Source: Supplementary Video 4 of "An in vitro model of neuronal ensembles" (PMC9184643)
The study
The authors dissociate hippocampal cells from late-stage mouse embryos (E17-18) and plate them on non-adhesive PDMS molds, where they assemble into spheroids that can become interconnected, a preparation called a Modular Neuronal Network (MoNNet). They follow its activity with calcium imaging over culture age, and use it to test drugs and schizophrenia-risk mutations.

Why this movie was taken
Most recordings in the study cover cultures up to about 30 days in vitro (DIV); this one shows two much older samples side by side, left DIV 49 and right DIV 64. No drug treatment is stated; the mouse strain is not given for this movie. Neurons express the calcium sensor GCaMP6f from the synapsin promoter (greyscale, brighter when calcium rises). Wide-field fluorescence, recorded at 30 frames per second for about five minutes; the printed clock runs from 0 to about 241 s, with roughly 0.5 s between distinct movie frames. Scale bar 500 µm.

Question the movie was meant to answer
What calcium activity, if any, is seen in cultures of these ages, and how is it distributed in time within and between spheroids in each panel?

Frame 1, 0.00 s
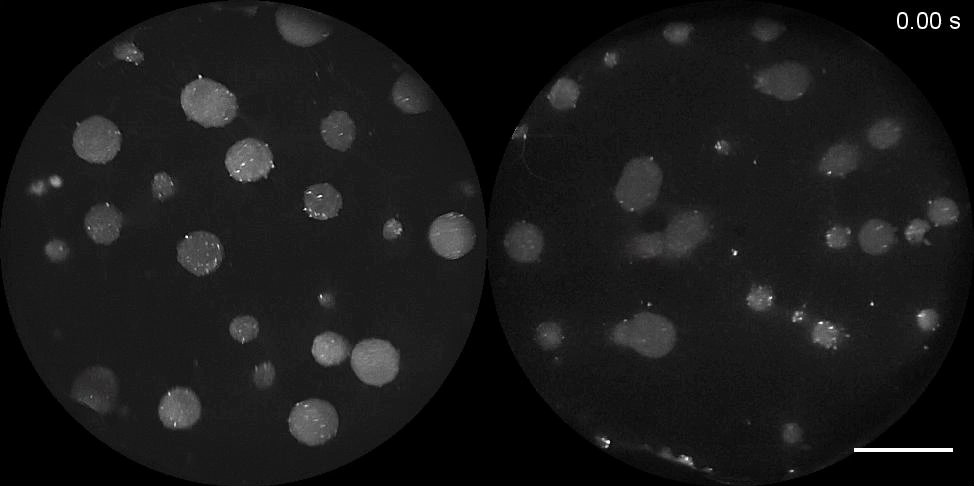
Each round body is a spheroid of hippocampal neurons, probably with glia that synapsin-driven GCaMP6f leaves unlabelled. Dissociated embryonic cells have clumped and rewired into a small recurrent circuit, and axons can join neighbouring spheroids. When neurons fire, calcium enters through voltage-gated channels and NMDA receptors, and the sensor brightens, then fades over a few hundred milliseconds or more. Recurrent excitation, restrained by inhibition, can recruit a whole spheroid into a burst, and axons can carry it to others. The movie asks whether such activity persists at DIV 49 and DIV 64, and whether spheroids fire alone or together.

At this instant both cultures still hold many intact, sensor-expressing spheroids, the larger ones roughly 200-300 µm across. Their even glow sums the resting fluorescence of many neurons, much of it out of focus. The bright points on their surfaces are probably single cell bodies that are active, rich in sensor or overloaded with calcium; one frame cannot separate these. At DIV 64 some spheroids are elongated or pear-shaped, perhaps from fusion, and one thin curved fibre near the edge may be a neurite. Few links are otherwise visible, but fine axons could be too dim to see. Brightness differences between spheroids may reflect sensor level, size or focus, so firing can be judged only from change over time.

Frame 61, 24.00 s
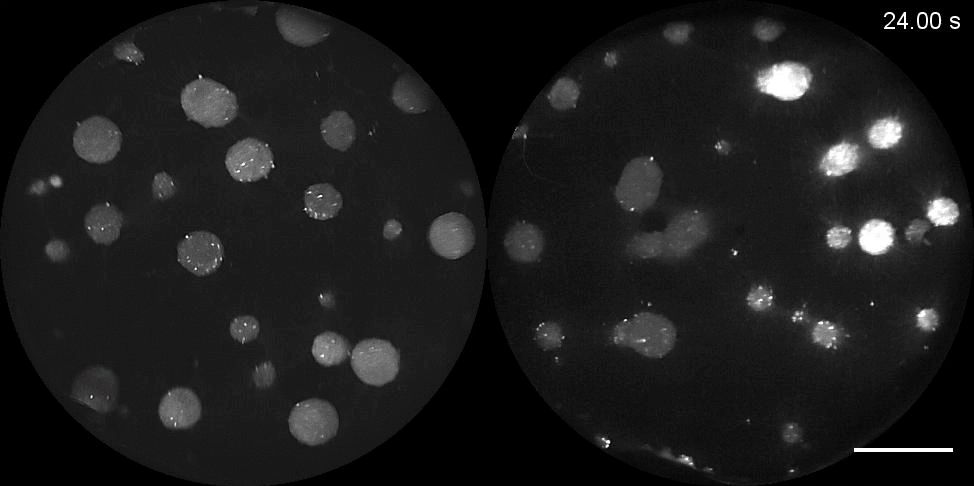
The DIV 64 culture fires in at least two groups of spheroids that are not fully separate. At 4.8 s two spheroids on one side brighten clearly and their neighbours modestly. At 14.4 s the large pear-shaped spheroid and two neighbours on the opposite side glow strongly, with fine processes radiating from the large one; by about 19 s most of that glow is gone, leaving brighter somata. At 24 s the side that lit at 4.8 s bursts as a second group: six spheroids brighten strongly or moderately, while a small one among them stays dim and the first group is near rest.

Neurons throughout each spheroid are probably recruited by recurrent glutamatergic excitation, with axons too faint to see linking them. Synaptic depression, potassium currents and inhibition could end it. At 14.4 s the second group and the oval and bilobed spheroids in between also rise by about 15-35%, while the small dim one hardly changes. That selectivity makes scattered light an unlikely cause and weak coupling across the culture probable.

At DIV 49 only scattered points change, as expected of single-cell activity, with no whole-spheroid burst seen. One sample per age cannot make this an age effect.

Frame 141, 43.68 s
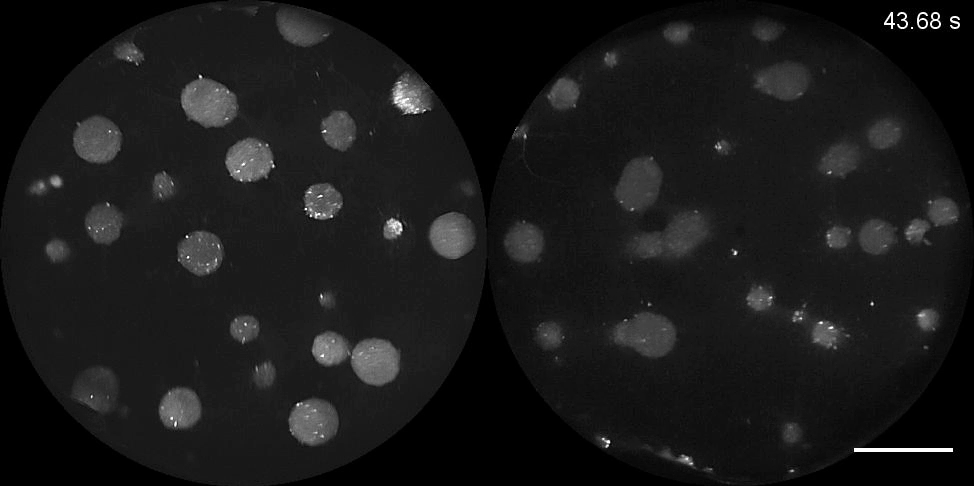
The DIV 49 culture also produces population activity, so its earlier silence was a gap between events. Between 36.8 and 38.2 s a large spheroid at the dish edge goes from rest to glowing throughout, and a small spheroid about 690 µm away begins to brighten in the same interval, peaking near 41 s. Both stay raised for over 4 s, longer than GCaMP6f's decay after brief firing, so repeated or sustained firing, or slow calcium clearance, is probable. By 43.7 s the large one is fading and individual somata stand out. The shared onset suggests an axonal link, though one co-occurrence could be chance. Nearby spheroids show no comparable rise, so recruitment is selective.

At DIV 64 the second group has lost nearly all its burst glow by 29 s, leaving a few bright somata that then dim. No spheroid bursts fully again, but the pear-shaped one rises modestly at 35 s, and at 39 s most active spheroids of both groups rise together by about 5-20%. The network can therefore still fire weakly in concert while full bursts are absent, as if depleted vesicles, afterhyperpolarising potassium currents or inhibition limit amplification rather than silence the cells.

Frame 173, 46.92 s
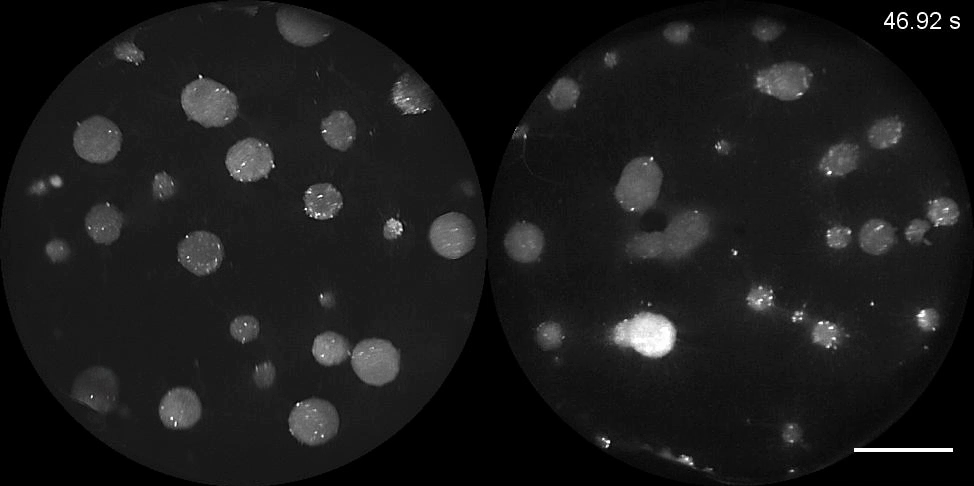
The second DIV 64 group bursts again about 20 s after its last burst. Between 43.7 and 44.1 s all six members go from rest to strong or moderate glow, while the small one among them again stays dim. The same members taking part twice makes stable synaptic coupling more likely than chance. Their order within 0.4 s is unresolved. The pear-shaped and oval spheroids rise with them by about half, without bursting, so excitation probably reaches them too. The glow fades over 2-3 s, leaving individual somata that probably fire longer or clear calcium more slowly. Somata in a nearby row of small spheroids brighten modestly, perhaps from weak input.

At 46.9 s, with that group mostly faded, the pear-shaped spheroid fires strongly, and the oval spheroid and the pear's two neighbours rise with it. In the second group only the top spheroid rises, slightly. The pear-shaped one led the second group by about 10 s before and now follows by about 3 s, which argues against a relay of fixed delay. Shared weak onsets with local amplification fit better.

At DIV 49 the edge spheroid and its small partner keep dimming, and no new burst appears.

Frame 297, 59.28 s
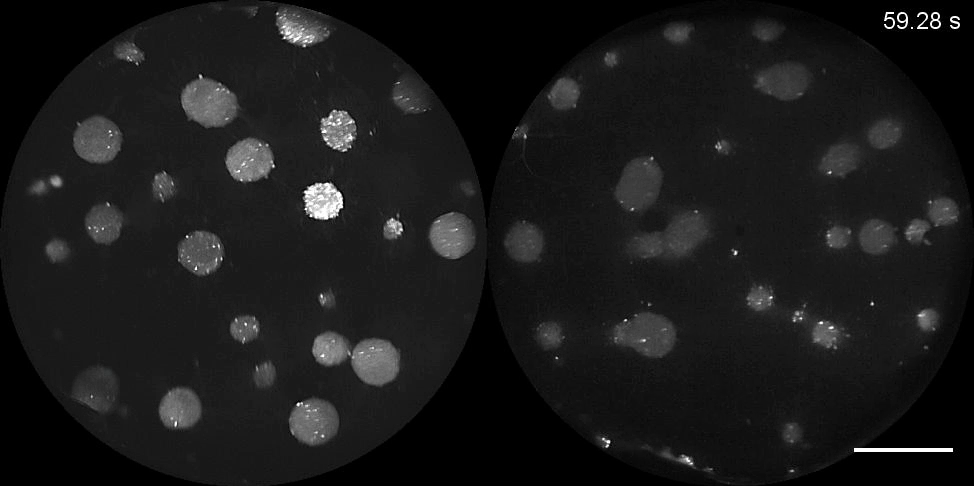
The DIV 49 culture recruits a new set of spheroids, in sequence. Between 50.1 and 50.5 s a large spheroid at the dish edge and a smaller one about 550 µm away jump together from rest to strong glow. A third, about 370 µm beyond the smaller one, rises only modestly in the same step, then ignites between 53.3 and 54.1 s. Axonal conduction and synaptic delay take milliseconds, so its partial response followed by a lag of about 3 s suggests that input from the first two slowly built up recurrent excitation to threshold. The small spheroid that fired at 38 s brightens again in the same 0.4 s as the first two, although its large earlier partner keeps dimming. One spheroid can thus take part in different sets. All three large members are still raised at 59.3 s as somata re-emerge.

At DIV 64 the pear-shaped spheroid fires a second pulse at 50.1 s, with the oval and edge spheroids rising in step, then fades. At 54.1 s most active spheroids across the culture rise together by about 5-25% and fall within about 1-2 s. Short post-burst pauses therefore do not abolish shared firing.

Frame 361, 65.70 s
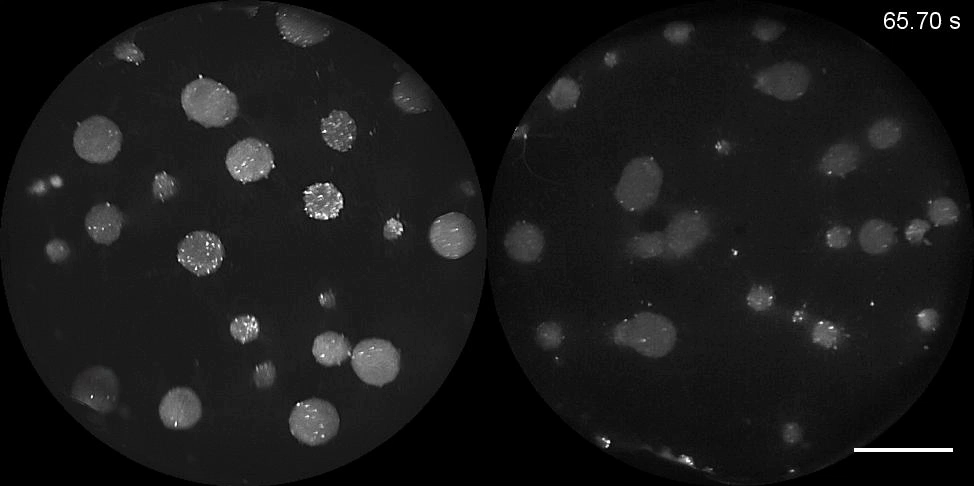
The DIV 49 burst winds down while neurons in two other spheroids become active piecemeal. The edge spheroid and its smaller partner lose most of their remaining glow. The late-recruited third fades more slowly and is still raised at 65.7 s, about 12 s after it ignited. As the shared glow falls, its somata stand out at differing levels, probably because firing and calcium clearance vary between neurons.

Meanwhile, a small spheroid deeper in the culture gains bright somata and some diffuse glow from about 60 s, mostly on one side at first. A larger spheroid about 440 µm away follows gradually from about 62-64 s. Only a subset of neurons seems recruited, unlike in whole-spheroid bursts. Weak input through unseen axons could explain this gradual spread, as could local spontaneous firing; inhibition may keep it from igniting a full burst. The small spheroid active at 38 and 51 s fires again near 61 s, so it may have a rhythm of its own.

At DIV 64 no spheroid bursts, but at 59.7 s nearly all active spheroids of both groups rise together by about 10-40%, then decay within about 2 s. This is probably a brief, synchronous volley that recurrent excitation fails to amplify.

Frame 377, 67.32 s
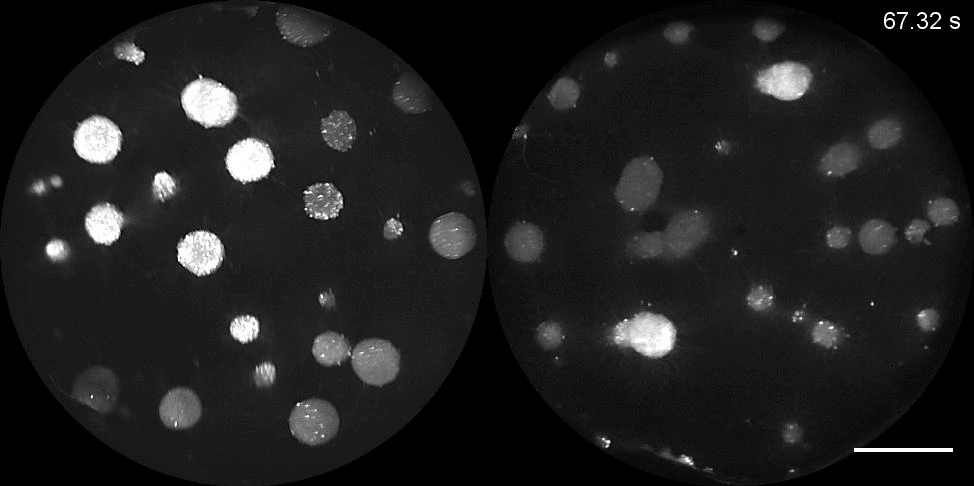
A large network in the DIV 49 culture ignites almost at once. Five large spheroids jump between 65.7 and 66.1 s and glow near display saturation by 66.5 s, with smaller partners rising alongside or slightly later. This group spans over 1 mm, and its order within 0.4 s is unresolved. The two spheroids active piecemeal since about 60 s are among its members, so their activity may have been a build-up to this burst rather than input held in check by inhibition. Fine processes show around the uppermost large spheroid, and a faint bridge extends between two others, supporting axonal coupling. The large spheroids of the previous burst keep fading and do not join.

At DIV 64, nearly all active spheroids rise weakly together at 66.9 s. Over the next 0.4 s the pear-shaped spheroid and the top spheroid of the second group, about 1.5 mm apart, go on to a full burst, while the other members of that group stay at a weak rise. A shared volley therefore seems to reach the whole culture, and local excitability probably decides which spheroids amplify it. This strengthens the case for long-range coupling over coincidence.

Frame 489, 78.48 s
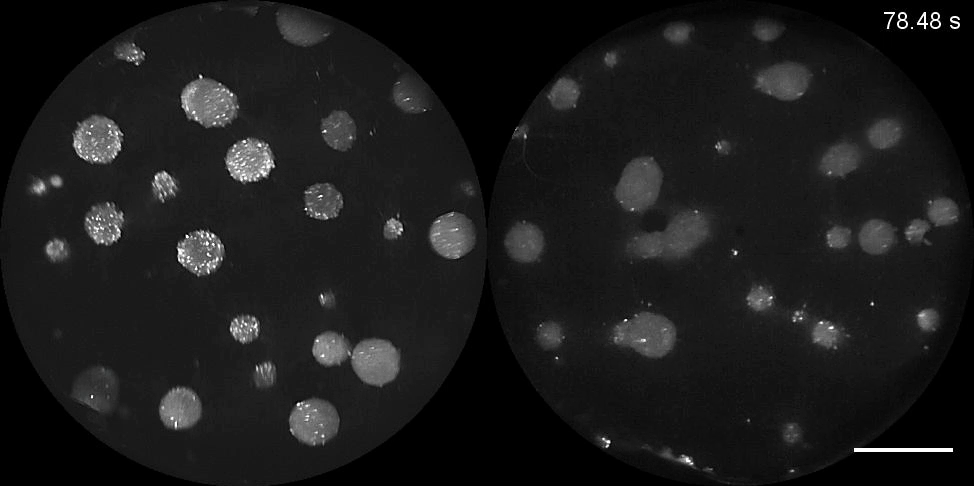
The DIV 49 network ignited almost together but shuts down spheroid by spheroid, so termination is probably set locally while axons synchronise onset. The large central spheroid, one of the two active before the burst, resolves into separate somata by about 69-71 s, and the nearest large one to its side follows soon after. The upper three stay near display saturation longer, which hides their early decay, then fall mainly between 73 and 76 s. The earlier fade of the pre-active spheroid may reflect synapses already depressed or potassium currents already engaged. Within the uppermost spheroid, neurons on one side remain raised at 73 s after the rest have dimmed, so even one spheroid does not stop uniformly. At 78.5 s scattered somata are still bright.

At DIV 64 bursts are shorter but repeat. At 69.3 s, 2 s after igniting, the pear-shaped spheroid fires a second strong pulse, with a smaller one in the top spheroid and a 10-35% rise in the other active spheroids. The top spheroid is near rest by about 72 s and the pear-shaped one by about 75 s. At 78.5 s a new shared rise begins across the culture, largest in the top spheroid.

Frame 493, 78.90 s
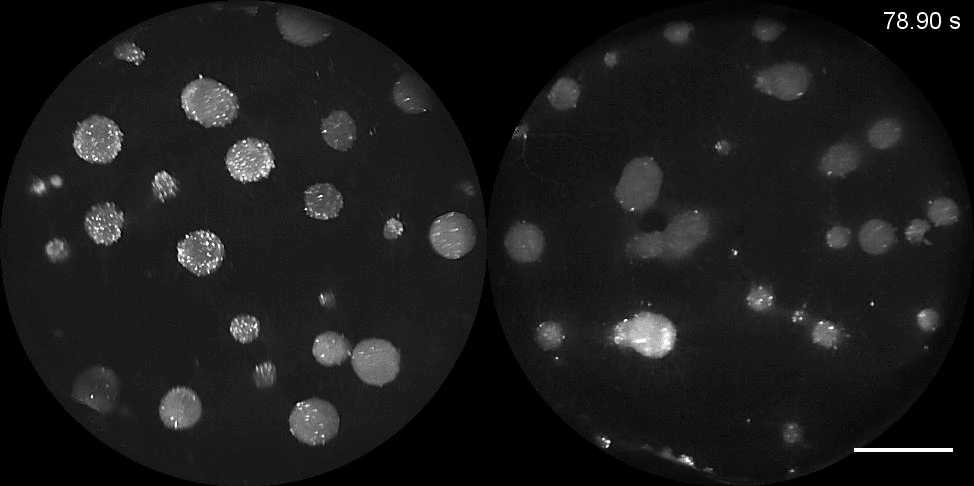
The pear-shaped DIV 64 spheroid turns the culture's latest shared volley into a full burst, going from a weak rise to strong glow within about 0.4 s, as expected when recurrent excitation recruits most of its neurons. It first fired with all the others at 78.5 s; the top spheroid, its partner at 67 s, rose then too but is already declining. The long-range signal probably reached both, and only the pear-shaped one amplified it. The intervals between its burst onsets have shortened from about 20 s to about 12 s, so its excitability can recover within 12 s and its rhythm is irregular.

Calcium is highest in a patch of the rounded end away from the narrow pole, perhaps where neurons fire hardest or started first, though denser sensor there could look the same. Fine processes light up around the body. A small neighbour about 500 µm away brightens modestly, including individual somata, while the bilobed spheroid at similar distance does not brighten further. That favours real synaptic drive to the neighbour over scattered light.

At DIV 49, the network shows no new burst.

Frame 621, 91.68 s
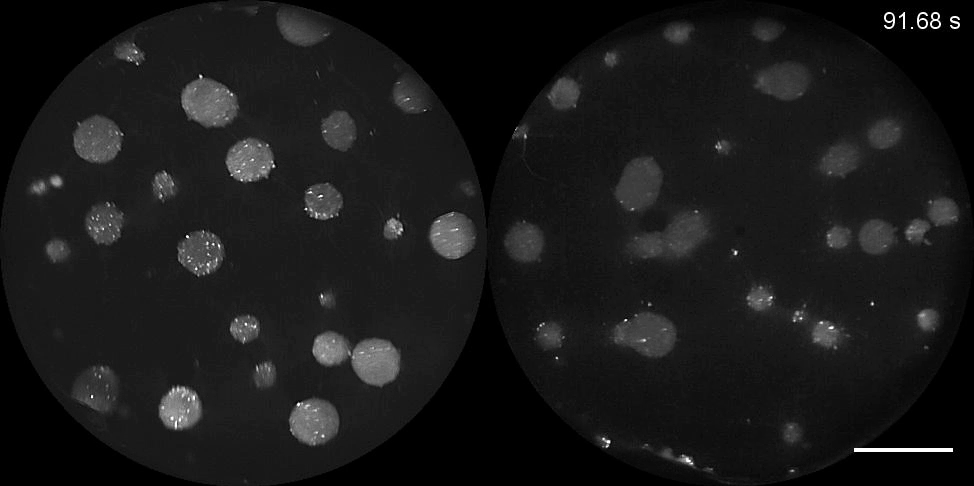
The pear-shaped DIV 64 spheroid fires a second strong pulse at 80.5 s, about 1.6 s after the first, then ends its burst abruptly: most of the shared glow is gone by 83.3 s. The patch at its rounded end does not stand out at rest, so locally stronger or longer firing is more likely than denser sensor. Somata in the small neighbour about 500 µm away stay bright at 83.3 s and then dim gradually. That persistence after the pear-shaped spheroid dims again favours real activity over scattered light. At 85.3 s both groups and the spheroids between them rise together once more, by about 10-45%, without a burst.

At DIV 49 the large network keeps recovering, although many somata in its central spheroid remain bright. The small spheroid that fired at 38 s fires again near 85 s; its peaks at about 41, 52, 62, 73 and 85 s suggest a slow local rhythm. A large edge spheroid about 300 µm away does not follow. Another spheroid, roughly 800 µm from the central one, brightens slowly from about 80 s and faster from 87 s, with its somata standing out. This gradual recruitment could be a build-up toward a full burst or remain partial.

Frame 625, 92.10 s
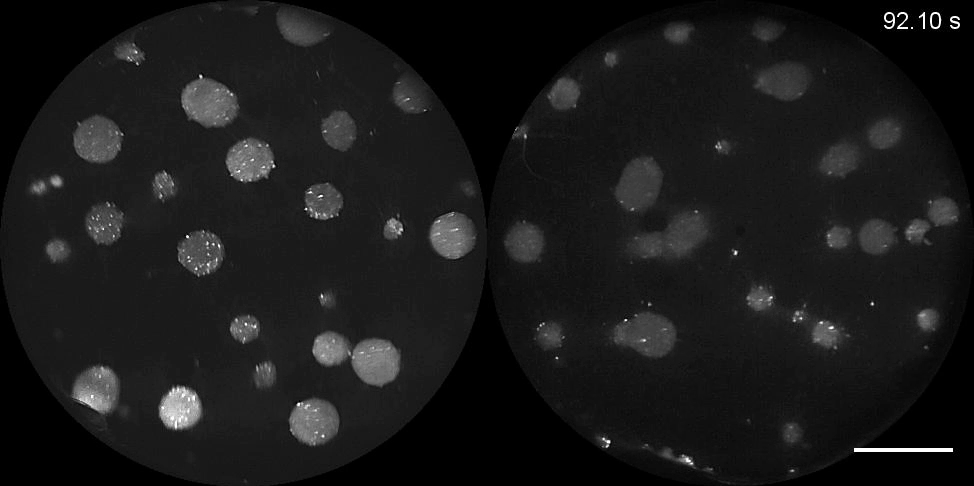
The slow build-up in the DIV 49 culture now coincides with a full burst next door. A large spheroid at the dish edge, about 430 µm from the one that has been brightening since about 87 s, goes from rest to glowing throughout within 0.4 s, as expected when recurrent excitation recruits most of its neurons. The slowly brightening spheroid gains more shared glow in the same interval. A lead of about 5 s in one member before abrupt joint activity resembles the build-up before the 66 s network burst. Gradually recruited neurons may therefore have driven their partner to threshold through unseen axons, although independent firing remains possible.

Calcium appears highest on the side of the edge spheroid facing the dish wall, where firing may have begun or be strongest, though light reflected by the wall could exaggerate this. The central and other nearby spheroids do not join, so recruitment stays local. At DIV 64, no group fires.

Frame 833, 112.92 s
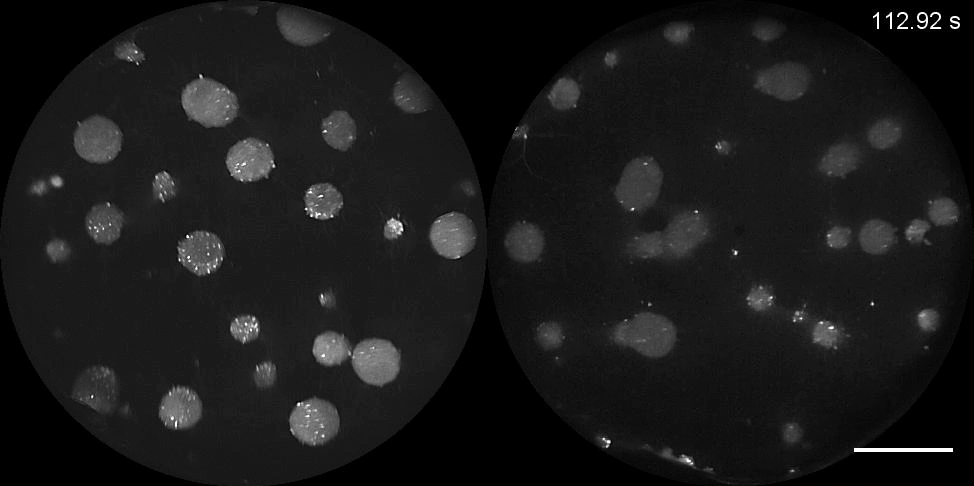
The two neighbouring spheroids at DIV 49 complete a joint burst but recover at different rates. The edge spheroid still gains calcium after its abrupt onset. By 95.7 s its upper side as well as its wall-facing side is bright, so reflection alone cannot explain its uneven glow. Its shared glow falls mainly between 98.9 and 102.5 s, exposing somata, and it is near rest by 112.9 s. The partner, already partly active before onset, lights up throughout, stays strong to about 99 s and is still slightly raised at the end. Here the earlier starter outlasts its follower, unlike in the 66 s burst, so starting first does not predict stopping first; probably local firing, inhibition and calcium clearance set each duration.

The small spheroid whose somata lit before that network burst gains bright somata again by about 102 s. This partial recruitment could precede another network burst.

At DIV 64 no spheroid bursts, yet the culture fires together weakly at 96.9, 101.7, 104.1 and 108.9 s, with rises of roughly 10-45% spanning both groups. At 106.5 s only the pear-shaped side and the oval and bilobed spheroids rise. The groups are therefore linked but separable, and amplification, not communication, is what fails.

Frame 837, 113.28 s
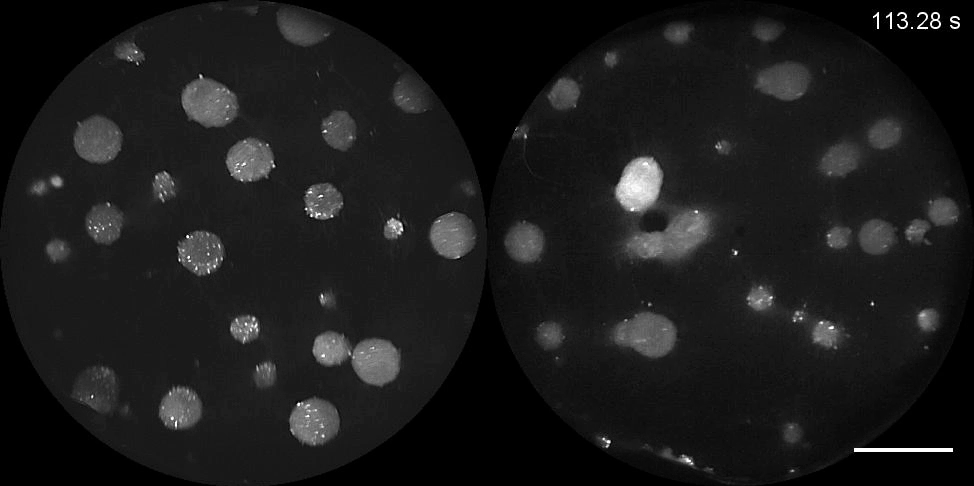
The DIV 64 culture breaks its run of weak shared events with a burst in an oval spheroid, which goes from rest to strong glow throughout within 0.4 s, again as expected when recurrent excitation recruits most of its neurons. The bilobed spheroid about 300 µm away brightens more modestly in both lobes. Local streaks and spots within it also rise, so some neurons there are probably firing, through axonal drive or contact with the oval body. Part of its glow and the surrounding haze could be scattered light or out-of-focus neurites, against which a rounded non-fluorescent body between the two now stands out.

The pear-shaped spheroid, about 770 µm from the oval one, and the spheroid at the nearby dish edge rise by about half, and the second group, over 1 mm away, by roughly 10-45%. The same spheroids rose together in earlier weak events when nothing nearby was bursting, so scatter is not needed to explain this. A volley probably reaches the whole culture and this time the oval spheroid amplifies it, so full bursts are not confined to the pear-shaped spheroid and the second group.

At DIV 49 the partial somatic activity continues without igniting a network burst.

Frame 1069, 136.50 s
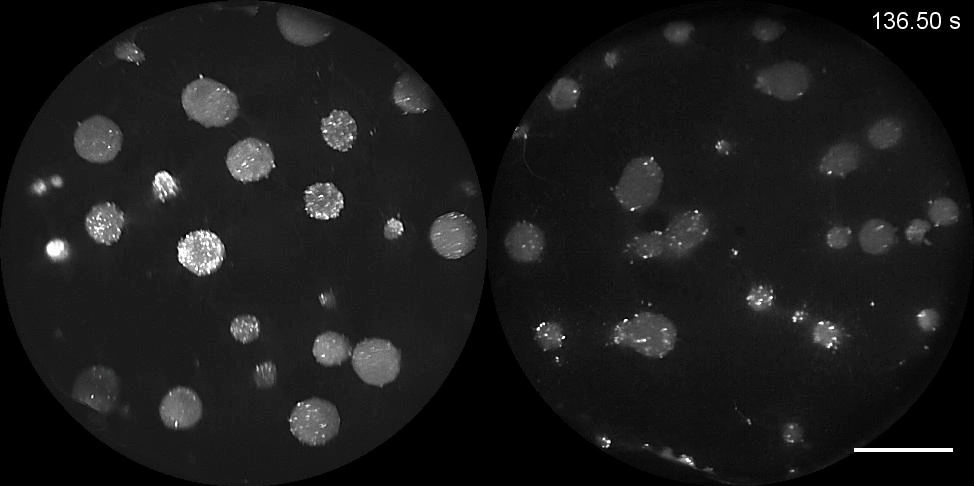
At DIV 64 the burst grows into a long train of pulses. The bilobed spheroid ignites by 117.7 s as the oval one fires again, and from then to about 132 s both pulse in step every 1.2-1.6 s. At 120.5 s the top spheroid and two neighbours of the second group burst once, their other members rising modestly. The pear-shaped spheroid rises with several pulses, bursts by 123.7 s and then pulses in phase with the oval one, while somata in its small neighbour light up. Most glow has faded by 136.5 s. Superbursts of repeated bursts are known in hippocampal cultures beyond 30 DIV, with much faster internal rhythm (PMC5802926). Here each pulse may end by brief depression or inhibition, while persistent excitation restarts the linked spheroids together.

DIV 49 passes activity on in longer steps. At 114.9 s the small spheroid with early bright somata fires with a large edge one; lower spheroids follow at 117.3 s, two neighbours about 370 µm apart at 121.7 s, a small upper one from 125 s, the central one at 131.7 s and a small one beyond it at 133.7 s. Lags of seconds far exceed axonal delay, so slow recruitment to threshold or independent firing is likelier than a simple relay.

